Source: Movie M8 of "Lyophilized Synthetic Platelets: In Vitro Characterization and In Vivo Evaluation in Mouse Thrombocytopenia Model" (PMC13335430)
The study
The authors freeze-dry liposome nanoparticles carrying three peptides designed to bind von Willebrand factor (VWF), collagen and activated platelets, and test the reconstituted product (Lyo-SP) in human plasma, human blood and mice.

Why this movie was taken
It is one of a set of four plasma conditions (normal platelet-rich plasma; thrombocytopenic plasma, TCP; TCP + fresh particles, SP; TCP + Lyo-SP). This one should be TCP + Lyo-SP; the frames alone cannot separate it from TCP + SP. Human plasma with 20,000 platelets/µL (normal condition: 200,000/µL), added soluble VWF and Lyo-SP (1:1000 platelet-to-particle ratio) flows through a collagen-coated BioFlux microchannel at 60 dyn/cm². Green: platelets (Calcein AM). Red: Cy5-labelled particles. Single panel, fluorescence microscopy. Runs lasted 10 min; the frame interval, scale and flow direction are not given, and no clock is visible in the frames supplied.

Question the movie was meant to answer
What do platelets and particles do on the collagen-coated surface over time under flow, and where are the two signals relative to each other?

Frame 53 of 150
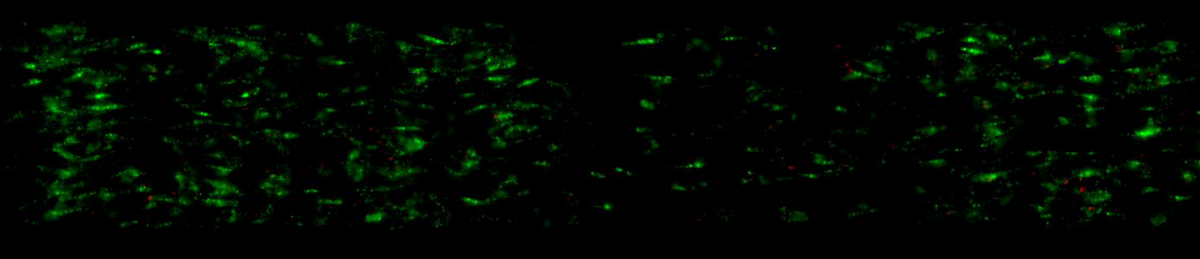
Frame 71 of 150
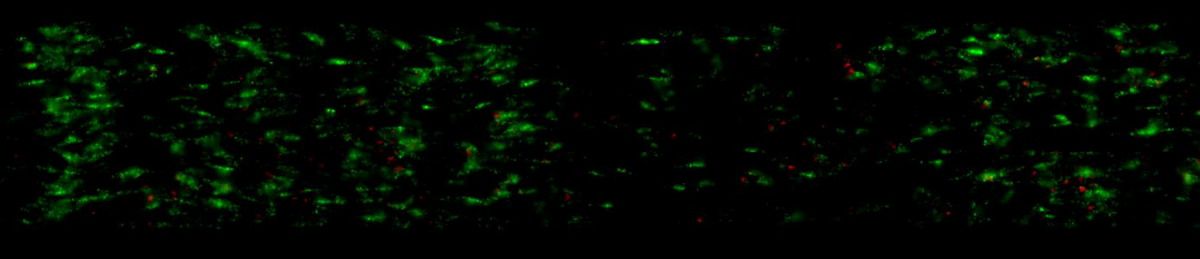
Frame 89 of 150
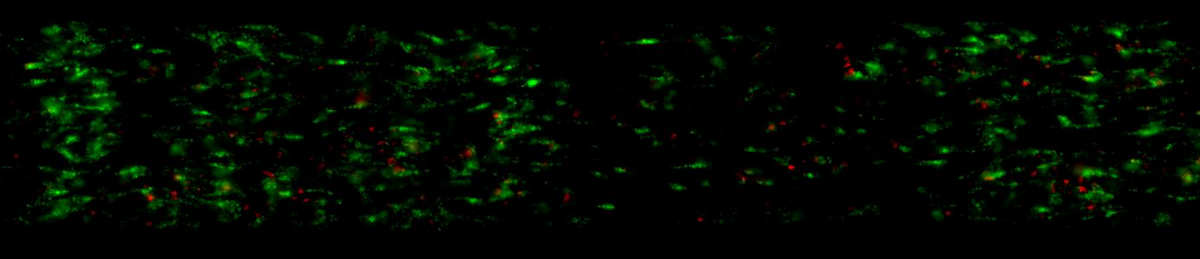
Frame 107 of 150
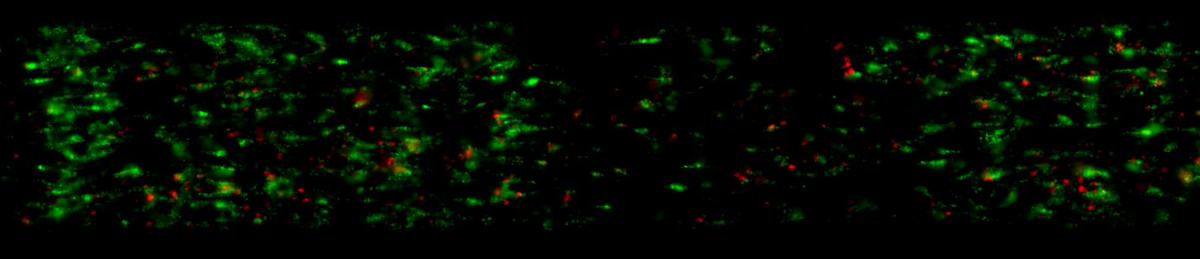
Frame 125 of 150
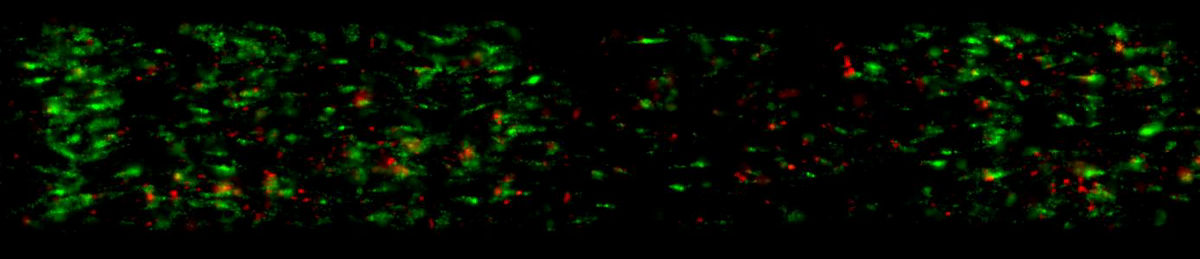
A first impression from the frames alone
Particle capture accelerates almost exponentially, as if captured material creates new capture sites. By the notes' measurements, Cy5 more than doubles in frames 53-71 and 71-89, roughly doubles in 89-107, and is still rising by half in 125-143, while platelet cover grows only about an eighth to a sixth per interval. A constant particle supply on fixed sites should give linear, then saturating capture. Growth this steep suggests that retained particles, with VWF bound by their peptides, catch further particles, or that a hidden site such as deposited VWF or activated αIIbβ3 increases much faster than platelet cover. A display threshold or slow arrival of particles through the tubing could mimic it.

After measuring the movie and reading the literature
Particle build-up accelerates, but is not exponential
Artificial-platelet particles pile up ever faster on the platelet-coated surface mainly because new landing spots keep appearing, while in 55 of 58 early spots filling failed to speed up in proportion to the particles already held, as simple self-catalysis would require.

What cannot be tested comes first. The files hold no raw Cy5, no measure of particles in the inflow, no activation marker and no platelet-free plasma run. The kinetics can be described; their cause cannot be established.

Platelets are already depositing by frame 7 and near a first plateau by frame 30, while particles are scarcely detectable until about frame 40. Particle signal then grows 2.9-, 2.2-, 2.0-, 1.7- and 1.5-fold over successive 18-frame intervals, so the first reader's measurements stand. But relative growth falls throughout, from 0.073 to 0.021 per frame, whatever display cut is used. A lagged power law of exponent 2.7 fits better than an exponential. Fresh particles in M7 behave alike, with exponent 2.2.

Single spots show why. In M8, 294 spots appear at staggered times, at a near-constant rate during frames 50-120. Among 58 unsaturated early spots, filling rose about 1.6-fold, then levelled, while the amount held rose sixfold. In 55 of 58 (36 of 39 in M7), late filling fell short of proportionality to the amount held. Simulated exponential spots would have sped up tenfold. Simulated steady-filling spots with a supply ramping up until frame 80 match best. I therefore favour staggered recruitment with roughly steady filling (about 65%), probably helped by an early ramp in supply or surface competence.

Several measurements cut the other way. Filling is not strictly constant. Most early traces curve upward, 77% in M8, and 51 of 132 fit an exponential better than a line. In M7 late spots fill slightly more slowly (rho -0.18) and recruitment declines after about frame 100. A weak, self-limiting self-catalysis therefore remains possible. One test I first leaned on, slopes independent of onset, cannot separate steady from exponential filling; it does exclude a display threshold or rising supply acting alone, which simulate to rho -0.86 or lower.

New spots do not prefer old ones' neighbourhoods, in a test that detects planted clustering. Particles with VWF in buffer begin capture immediately; M3 decelerates and M4 is near linear, with a mild late rise. Medium, dose and platelets all differ there.

Spots favour platelet-rich ground, and activated platelets bind particles better (Figure 3D). Yet platelet arrival scarcely predicts particle onset, so platelet maturation is only a candidate. The paper plots platelet kinetics but only endpoint particle data in the figures opened; supplementary images could not be displayed. Time-resolved particle capture by sheared VWF is known, as is a lag in platelet deposition on collagen. What remains new is modest: a two-movie, per-spot description.

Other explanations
1. Self-catalysis by retained particles plus VWF: simple proportional form about 5%, weak or self-limited form about 15%. For: early rise in slope, upward curvature in most early traces. Against: 55 of 58 and 36 of 39 early sites fill below the proportional prediction; late sites are no closer to early ones than shuffling predicts (24.5 px, null 21.0-25.5; M7 24.8, null 23.2-28.6), in a test that detects planted clustering. Particle-only M3 and M4 start at once (onset in the first 20 frame-equivalents in 79 of 119 and 55 of 141 sites), and mean slope in early sites falls. M4's R-G signal steepens mildly (power 1.19), which favours the rival. Independence of slope from onset does NOT discriminate: simulated exponential sites give it too (rho 0.07).

2. Rising supply or tubing delay: about 10% alone, about 40% as a contributor before frame 80. For: the ramped-supply simulation matches early slopes best. Against it alone: every common-start supply simulation gives rho -0.86 or -0.87 between slope and onset, against 0.09 and -0.18 observed. Stream Cy5 is unreadable because black is clipped.

3. Display threshold alone: about 5%. Simulated common start with clipping gives rho -0.97. A non-linear display is untested.

4. Pre-formed aggregates arriving: about 10%. Against: only 10% (M8) and 8% (M7) of sites gain more than half their signal in one 4-frame step.

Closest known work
PMC13453939 (opened, passages), nearest: shear-stretched VWF captures vesicles and synthetic particles in microchannels, with binding plotted over time, near platelets. Same: particle capture under shear over time. Different: shear was ramped, particles not triple-peptide liposomes; no constant-shear acceleration or site recruitment in the passages read.

PMC3552855 (opened, passages): platelet accumulation on collagen has a lag, longer at high shear and attributed to VWF adsorbing first, then growth summarised by a linear slope. Same: lag on collagen. Different: platelets, not particles. Here platelets deposit early, so this lag does not directly explain the particle lag.

PMC12934299 (opened, passages): triple-peptide platelet-mimicking liposomes tested by T-TAS occlusion; no particle kinetics in the passages read.

PMC12687593 (not opened; abstract): simulated VWF-platelet aggregate growth.

Left as new: a per-site description of delayed particle recruitment on platelet-bearing collagen, in two movies.

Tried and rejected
Pure exponential, exponential plus offset, and lagged straight line (worse fits). Common-start clipping and common-start rising supply (simulated, slope-onset rho -0.86 to -0.97, not seen). Slope-onset independence as evidence against self-catalysis: withdrawn, because simulated exponential sites also show it. Clustering of late sites round early ones (none; planted control detected). Single-step aggregate arrival (8-10% of sites). Fixed delay after platelet arrival (rho 0.13-0.14). Timing of left, middle and right thirds differs little (t50 119, 119, 117). Green gain near red sites (9.3 against 3.8 in M8) is uninterpretable because of overlap and bleed. M3 and M4 contain 308 and 224 near-zero frame-to-frame differences, so rates were averaged over 50 frames. Their first movie frame may not be the flow start.

